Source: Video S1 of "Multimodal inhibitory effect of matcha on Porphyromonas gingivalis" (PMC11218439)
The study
The authors treat P. gingivalis, a Gram-negative bacterium associated with periodontitis, with matcha extract (ME, the water-acetone extract of powdered tea leaf, dissolved in DMSO) and examine its growth, cell envelope, aggregation and adherence. They also run a clinical mouthwash study.

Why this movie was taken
It follows the surface of individual bacteria over time by high-speed atomic force microscopy. P. gingivalis ATCC 33277 (wild type) cells in PBS were left to settle on a glass slide, ME was injected through a needle, and the surface was scanned continuously with a fine tip. The caption gives ME at 1 mg/mL. It is a single grey-scale panel with no fluorescent marker; in such images grey level normally reports height (brighter is higher), though the paper does not state this. Each image is built up by scanning, so streaks or incomplete areas can come from the scan. The frame interval, exact moment of injection relative to the first frame, and scale are not given for the movie; no clock or scale bar is visible in the frames supplied.

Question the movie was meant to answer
Does the shape or surface of the bacterial cells change over time after ME is added, and if so how?

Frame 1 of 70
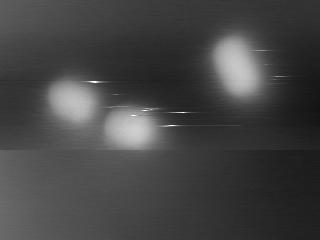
Three *P. gingivalis* cells rest on the glass with smooth, rounded, apparently intact envelopes, one a short rod and two closer to ovoid, as expected for this non-motile coccobacillus. Assuming grey level reports height, each stands as a continuous dome with no visible pit, collapse or bleb at this resolution. The lower ovoid cell is cut off flat where the scan breaks, so its full outline is unknown.

In Gram-negative bacteria, a thin peptidoglycan wall and an outer membrane of lipopolysaccharide, phospholipid and protein together resist turgor and hold the cell's shape. *P. gingivalis* also carries fimbriae and gingipain proteases on its surface and sheds outer-membrane vesicles; none of these is resolved here. PBS supplies no nutrients, so growth should contribute little to any shape change.

The experiment asks whether matcha extract alters this envelope. Tea catechins, likely among its active components, are known to bind membrane lipids and proteins, so possible outcomes include roughening, blebbing, leakage and shrinkage, or clumping. Short streaks beside the cells probably come from the tip losing contact or catching loose material, so I would not read them as leakage. Whether extract has already arrived is unknown, making this a provisional baseline.

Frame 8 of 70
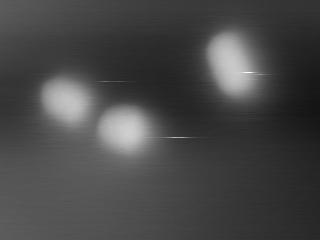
All three *P. gingivalis* cells hold their shape over this interval, so their envelopes still appear to be carrying turgor normally. The short rod stays a rod, and the two ovoid cells keep smooth, continuous domes with no lasting dent or bleb. The lower ovoid cell, cut off earlier by the scan, now proves to be a complete, nearly round coccobacillus.

Once, around frame 5, all three read about one seventh lower together, then regain their height in the next scan. Water leaving and re-entering three separate cells in step is possible, but a passing change in how the tip tracks the surface is likelier, and this sets how far apparent height can waver without any lasting injury.

The cells remain attached to the glass: all three shift by a similar small amount in nearly the same direction and the two neighbours keep their gap, which fits drift of the sample under the tip better than cells moving or clumping.

Either the extract has not yet reached these cells, or it has and any early binding to lipopolysaccharide or surface proteins has not deformed the envelope at this resolution.

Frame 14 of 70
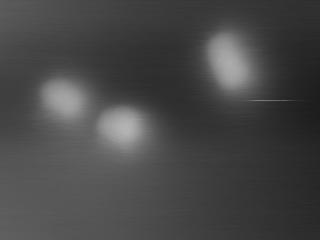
The three *P. gingivalis* cells hold their shape and spacing through most of this interval, then in the latest scan all abruptly look about a quarter lower and slightly smaller. The rod shortens a little at its lower end and the two ovoid cells draw in at their lower margins, yet each remains a smooth dome with no pit, bleb or rupture.

If this is real height loss, the envelopes have probably lost some turgor, as could happen if catechins disturbed the membranes and let solutes and water escape. But three separate cells dimming together within one scan, while the darkest glass between them looks slightly lighter, equally suggests altered tip force, tracking or grey scaling, perhaps from injecting the extract. The milder shared dip around frame 5 had reversed by the next scan, which favours the measurement. Tip streaks near the cells also increase shortly beforehand, which might mean disturbed fluid, loose particles or a stickier surface.

I would treat this as only a possible response: persistent or progressive shrinkage would support envelope damage, whereas recovery would again point to the measurement.

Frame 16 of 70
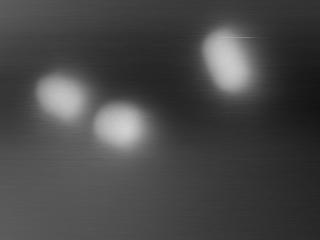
All three *P. gingivalis* cells regain their apparent height and fuller outlines over two scans, so their envelopes had probably not lost turgor for good. The rod and both ovoid cells brighten together, partly in the first scan and further in the second, and remain smooth domes without a pit, bleb or new contact between neighbours. This weakens the earlier suggestion of envelope damage: a membrane made leaky by catechins would not be expected to refill so quickly and in step in three separate cells.

The glass darkens as the cells brighten, which favours a passing change in tip tracking or grey scaling. A brief osmotic shrinkage, with water leaving before DMSO equilibrates across the membranes, could also reverse but would not explain the glass.

Short streaks still cross or border the rod and one ovoid cell, so loose material or intermittent tip contact may persist. Neither extract arrival nor a lasting surface response is established yet.

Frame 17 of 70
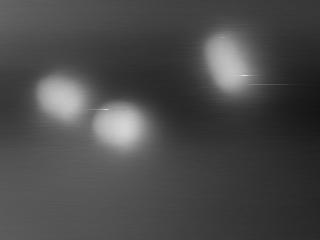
The rod-shaped *P. gingivalis* cell now looks slightly lower and narrower than its neighbours, while the two ovoid cells keep their height and outlines. Unlike the earlier dip, this one is not shared by all three cells. It could therefore be a small local loss of turgor or a softer envelope yielding to the tip, as catechins binding the outer membrane might cause. However, the change is modest, spans one scan and is no larger than the earlier reversible dip. The glass around the rod also lightens slightly, so uneven tip tracking remains at least as likely.

The rod's surface stays continuous, with no pit or bleb, and the ovoid neighbours remain separate. Short streaks now mark the rod's flank and the edge of one ovoid cell facing its neighbour. They may reflect loose material or a stickier surface, but brief tip slips on steep cell sides would look the same. Only continued lowering of the rod would make this a response to extract.

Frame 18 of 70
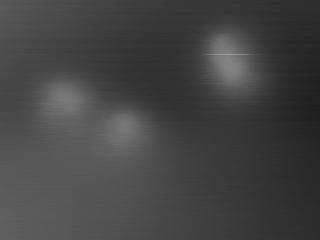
All three *P. gingivalis* cells suddenly lose most of their apparent relief within one scan, far more than in the previous frame, and their edges blur into the glass. The ovoid neighbours, whose height had held, now fade more than the rod. The selective lowering of the rod suggested earlier is therefore not supported.

If the cells had truly deflated, catechins would have to have permeabilised three envelopes almost at once, letting solutes and water escape. That is possible after a bolus of extract, but the peptidoglycan wall would probably leave flattened cells with defined margins. Here the outlines dissolve and the remaining peaks shift the same way, while the glass shading changes little. This fits a tip that barely touches the cells, perhaps because injection disturbed the fluid or cantilever.

The narrowing across the rod lies beside a scan streak, so I would not call it a constriction. No rupture or contact between neighbours is visible; recovery of relief would argue against lysis.

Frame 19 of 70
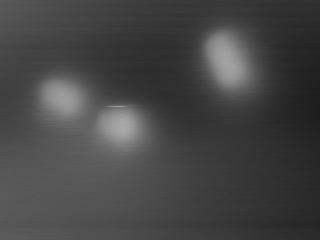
All three *P. gingivalis* cells regain much of their relief within one scan, so they had almost certainly not lysed in the preceding frame. The rod is again a continuous, smooth short rod, and its apparent narrowing beside the scan streak is gone, so no division or constriction was under way there. Both ovoid cells return as rounded domes, still separated by a gap.

A cell whose membranes had been permeabilised by catechins would not be expected to rebuild turgor this fast, least of all three in step. Brief loss of tip contact explains the dip better, and the small shared shift of the cells fits drift or tracking. Their margins remain soft, so incomplete tip tracking or mild envelope softening could persist.

The streak at the edge of one ovoid cell does not show release of cell contents. These envelopes look intact at this resolution, which does not exclude extract molecules already bound to them.

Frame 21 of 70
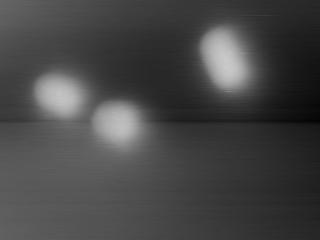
All three *P. gingivalis* cells return to full, firm-edged domes over two scans, so their envelopes appear to have kept their shape and turgor through the earlier fade. The soft margins I left open as possible envelope softening have now sharpened, making that reading unlikely. Recovery is staggered: the lower ovoid cell regains relief first, and the rod and the other ovoid cell match it one scan later. If each image is built from top to bottom, that order fits a tip regaining contact partway through a scan better than one cell reinflating ahead of the others.

The abrupt step in the glass is probably a scan offset, since the lower ovoid cell crosses it without a break in its surface. The rod shows no bleb or constriction, and the ovoid neighbours remain separate. Catechins may already be bound to lipopolysaccharide or surface proteins, but no lasting deformation shows at this resolution.

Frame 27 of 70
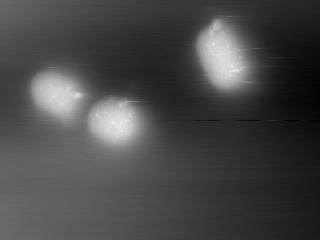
The three *P. gingivalis* envelopes turn from smooth to granular, the first change here that persists and builds over several scans. Small bumps appear around frame 23, clearest on the lower ovoid cell and near the upper pole of the rod, where a knob then grows out. The other ovoid cell follows, raising a small knob on the side facing its neighbour, though the gap between them stays open.

Catechins have probably reached the cells and are disturbing the outer membrane. By binding lipids and clustering surface proteins, they could make it buckle or bleb; in the same species, curry-leaf extract raised many blebs that grew in number and size (PMC8538566). Deposited extract, or catechin complexes with shed protein and vesicles, could also form such bumps. Firmer or sharper tip contact may reveal some fine grain, but would not readily explain knobs that emerge at different times and stay in place.

The cell bodies stay rounded and also read steadily higher, ending about an eighth above their earlier smooth level. Swelling or a thickening coat could raise them, but three cells rising together while the glass range also widens fits a tracking or grey-scale change as well. The wall still appears to hold form, without visible lysis.

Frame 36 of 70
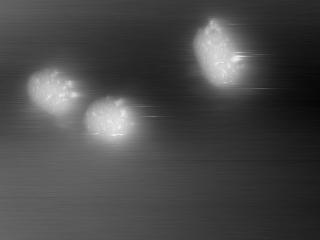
The *P. gingivalis* envelopes keep roughening at first, and the bumps come to cover most of each cell's exposed surface instead of staying at the first few sites. Most of this increase is over by about frame 30, after which the texture nearly levels off. The rod keeps its polar knob and gains a second on its flank, where I had noted only streaks; it holds its place from scan to scan, so material is probably attached there. The upper ovoid cell adds a knob beside its first, and on the lower one an early bump grows into a stubby projection at its upper margin.

Build-up at fixed sites that then slows fits catechins filling their binding sites, with the outer membrane blebbing or extract-protein aggregates accumulating on it. Height images cannot tell these apart. Several projections and most streaks lie on the same side of the cells, so the tip may be dragging soft material that way.

The cell bodies read higher until about frame 32, roughly a fifth above their smooth level, then sink together over the last four scans. That is slower than the earlier dips, so some loss of turgor is possible, but the shared timing still allows a tracking change. The bodies remain domed and the neighbours' gap stays open, so neither collapse nor aggregation is visible.

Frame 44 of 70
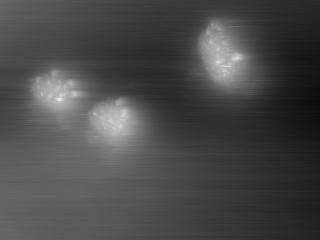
The *P. gingivalis* envelopes keep the coarse, knobbed texture they acquired earlier, but local remodelling continues. The upper ovoid cell gains a new bright bump away from its paired knobs: it shows first as a streak, then within a scan or two as a discrete spot that holds its site. The rod's mid-body likewise shows a small bump becoming distinct. Either could be a late bleb or a fresh extract-protein deposit. Elsewhere the rod's polar and flank knobs, the upper cell's paired knobs and the lower cell's stub stay put, and overall roughness rises little, so the fast phase is over. The flank knob remains even as its long streak fades, which supports firmly attached material or a stable bleb over tip slippage alone.

The cell bodies sink unevenly through this interval, with a brief partial recovery, and read lowest in the latest scan, the rod losing most. Their lower margins soften into broad, faint skirts. Leakage through catechin-disturbed membranes could be lowering the bodies beneath a persistent coat, but apparent height wavers between scans and the largely shared drop resembles earlier tracking dips, so deflation is only a possibility. Sticky material fouling the tip could also soften the margins. The ovoid neighbours remain separate, and no rupture is visible.

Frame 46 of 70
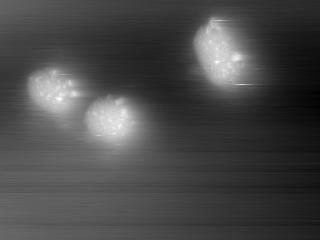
All three *P. gingivalis* cell bodies return to fuller, higher domes over two scans, so the deflation I raised as a possibility is not supported. The rod partly recovers first while the ovoid cells stay low, then in the latest scan all three rise together and the ovoid cells regain most of the lower margins that had faded into skirts. Cells leaking through catechin-damaged membranes would not be expected to refill so fast, so passing loss of tip tracking is the likelier cause of the dip.

The surface change does not reverse with it. The rod's polar and flank knobs, the upper ovoid cell's paired knobs and newer bump, and the lower cell's stub stay at their sites through both dip and recovery, and the grain between them remains. The coat or blebs are therefore probably firmly attached to the outer membrane, while the wall beneath still holds each cell's form. The upper cell's knobs stand out less now because the body around them reads higher again, not because they have shed. The gap between the ovoid neighbours stays open.

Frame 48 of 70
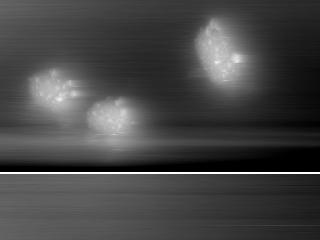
The *P. gingivalis* envelopes show no clear new response over these two scans. The rod's polar and flank knobs, the upper ovoid cell's knobs and the lower cell's stub all hold their sites, so the coat or blebs stay firmly attached and the fast roughening phase still looks over.

All three cell bodies step down in both scans, by about an eighth or more in total. In the latest one their margins turn ragged, most clearly on the upper ovoid cell's side away from its knobs, and the lower cell's bottom edge fades. Leakage through catechin-disturbed membranes could soften or lower the cells. A sharp break in the latest scan interrupts the bare glass as well, which points to disturbed tip tracking or a scan adjustment, although the lowering began one scan before it. The pale haze beneath the lower cell merges with a band running across the glass, so I would not call it spilled contents. The gap between the ovoid neighbours stays open. Only lowering or ragged margins that outlast this disturbance would suggest the wall is giving way.

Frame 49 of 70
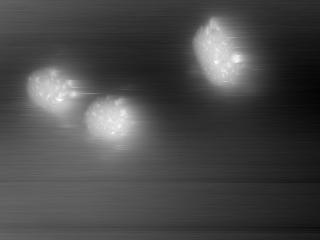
All three *P. gingivalis* cells regain fuller, rounder domes within one scan, so their walls still appear to hold form, and the ragged margins did not mark the start of collapse. The upper ovoid cell's side away from its knobs is smooth-edged again and the lower cell's bottom margin returns. The sharp break and the pale band across the glass vanish at the same time. So fast and shared a recovery makes disturbed tip tracking much likelier than leakage through catechin-damaged membranes.

The altered surface is unchanged by this. The rod's polar and flank knobs, the upper cell's knobs and the grain on every cell keep their sites, as expected of firmly held blebs or extract-protein deposits.

A thin streak now runs from one of the upper cell's knobs toward its neighbour. The tip may be tugging soft or sticky material there, but it lies along the scan direction, so I would not call it a bridge. The ovoid cells remain separate.

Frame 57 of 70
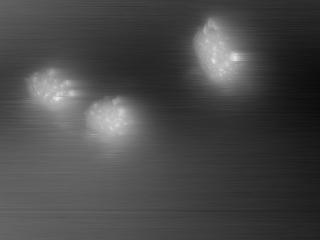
The *P. gingivalis* envelopes keep their altered coat without a clear new phase: the rod's polar and flank knobs, the upper ovoid cell's paired knobs and the lower cell's stub all hold their sites. This strengthens the view that early roughening has given way to a stable surface, either blebs held on the outer membrane or cross-linked extract-protein deposits.

The cell bodies sink, refill around frame 53, then read lower again over the last four scans, by about a fifth in each of the three. The upper ovoid cell's margins draw in and its knobs stand out more as the body around them reads lower. Slow leakage through catechin-disturbed membranes could do this, but the earlier low level reversed within a scan and all three cells waver by the same fraction, so tip tracking remains likelier. Only a decline without recovery would suggest lost turgor.

The streak from the upper cell's knob toward its neighbour vanishes by the next scan, so it was no lasting bridge, and the ovoid cells stay separate. No envelope visibly ruptures.

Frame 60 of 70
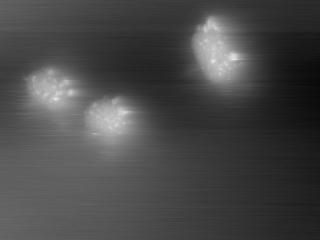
The lower ovoid *P. gingivalis* cell adds a new surface projection, so its coat is still being remodelled locally rather than being fully stable as I suggested. A short, pointed spur appears on its flank away from its neighbour within one scan and holds that site through the next two. A new outer-membrane bleb, or a piece of extract-protein deposit lifting or sticking there, could produce this. The spur lies along the scan direction, on the same side as the other cells' knobs, so the tip has probably drawn out soft material already there.

Elsewhere the rod's flank and polar knobs, the upper ovoid cell's paired knobs and the grain on every cell keep their places. A thin streak from one of the upper cell's knobs lasts a single scan, so again it is no bridge. The cell bodies stay domed without progressive lowering, which argues against ongoing turgor loss. No rupture or clumping is visible.

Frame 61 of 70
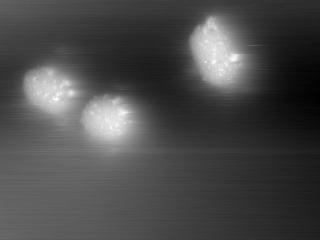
All three *P. gingivalis* cells read higher and fuller within one scan, each by about a quarter, so the walls beneath the altered coat probably still hold the cells' form. The upper ovoid cell's faded lower margin fills back into a rounded dome, and its knobs stand out less because the body around them reads higher. Swelling as water enters through catechin-disturbed membranes could also enlarge the cells, but three separate cells rising by the same fraction to a level seen before fits regained tip tracking better.

The rod's polar and flank knobs, the upper cell's paired knobs and the lower cell's spur all keep their sites, so these blebs or extract-protein deposits remain firmly attached. The spur's persistence through this change supports real surface material, even if the tip draws it out. A short streak at the lower cell's bottom edge is gone, so it was not a lasting growth. The ovoid neighbours' gap looks narrower only because their margins are fuller; they have not clumped.

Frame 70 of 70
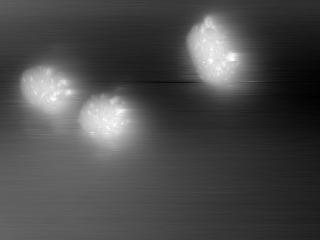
The *P. gingivalis* cells end the movie with their altered envelopes in place and their bodies still domed, with no clear new change over this interval. The rod's polar and flank knobs, the upper ovoid cell's paired knobs and later bump, and the lower cell's spur all keep their sites. The spur has now lasted many scans, which supports attached material, either a bleb or an extract-protein deposit. Streaks at the lower cell's margin come and go between scans, so they are neither growths nor leakage, and the small shared shift of all three cells fits drift.

Across the movie, the lasting response is a smooth surface turning granular and knobbed, fast at first and then nearly halting apart from a few late bumps, probably as catechin binding sites fill or free extract runs low. All three bodies also end reading about a fifth higher than when smooth; a coat or slight swelling could add height, but this level has wavered too much to read as growth. Neither rupture, lasting collapse nor clumping is visible. Domed bodies do not prove viability, since a wall can hold its form over leaky membranes, and without a DMSO-only movie here, extract remains the probable cause.

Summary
*P. gingivalis* keeps its form through a thin peptidoglycan wall and an outer membrane that together resist turgor; that membrane is also the first surface extract molecules would meet. No frame interval is given, so times are frame numbers.

From frames 1 to 21, three cells stay smooth, rounded domes. Shared losses of apparent height around frames 5, 14 and 18 reverse within a few scans, which fits unstable tip contact better than lysis.

From about frame 23 the envelopes turn granular and knobs emerge. Most of the roughening is over by about frame 30, when bumps cover most of each exposed surface. The rod's polar and flank knobs and the upper ovoid cell's paired knobs then hold their sites to frame 70, while the upper ovoid cell gains another bump near frame 41 and the lower one a spur at frame 58. Catechins have probably made the outer membrane bleb, or extract-protein deposits have built up on it. The bodies stay domed, so the walls still hold their form, and no rupture or clumping is visible. Their apparent height rises about a fifth by frame 32, then wavers in all three cells together, so it cannot be read as swelling or deflation.

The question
Partly answered. The surface clearly changes: cells smooth in frames 1 and 17 are granular and knobbed in frame 36, and remain so in frames 49 and 70. Overall shape changes little: the rod remains a short rod and the ovoid cells remain ovoid, with local projections but no lasting collapse.

The movie does not establish the cause. The injection moment is unmarked, there is no DMSO-only comparison here, and only three cells are seen. Relief rises as the grain appears, so firmer tip contact may have revealed some pre-existing grain, though not knobs that emerge at different times. In the study's companion movie at 0.1 mg/mL, one tenth of this dose, a clearly imaged pair of cells stays mostly smooth, with isolated bumps, through the first sixty-odd frames, before and after particles and larger masses arrive. That fits a dose-dependent coating, but magnification and injection time there are also unknown and it is not an untreated control. Blebs and deposits cannot be separated, and viability is not measured. In the same species and with the same kind of microscopy, curry-leaf extract raised many blebs within minutes and also depolarised the membrane (PMC8538566); EGCG, a major catechin, roughened *E. coli* and could leave grooves (PMC3496731).

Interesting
First, the knobs keep fixed sites, including the rod's pole. This could mean weak points in the envelope or clusters of surface protein that bind catechins; EGCG has been seen depositing on an *E. coli* outer-membrane porin (PMC7221614). I am fairly sure of the persistence but unsure of its cause, because many projections lie on one side along the scan direction. Rotating the scan angle and imaging fimbria and gingipain mutants would test it.

Second, roughening is rapid, then nearly stops apart from a few late bumps. Binding sites may saturate or free extract may run low. Confidence is moderate, since fine grain depends on tip contact. Dose series, a second injection and washout, with DMSO controls, would separate these.

Third, the cell bodies stay domed beneath the altered surface. The wall may hold form while the outer membrane is disturbed, or a cross-linked coat may stiffen the envelope. The domed form is clear, but both explanations are guesses. Force-indentation measurements combined with a membrane-permeability dye and electron microscopy of sections could distinguish them.

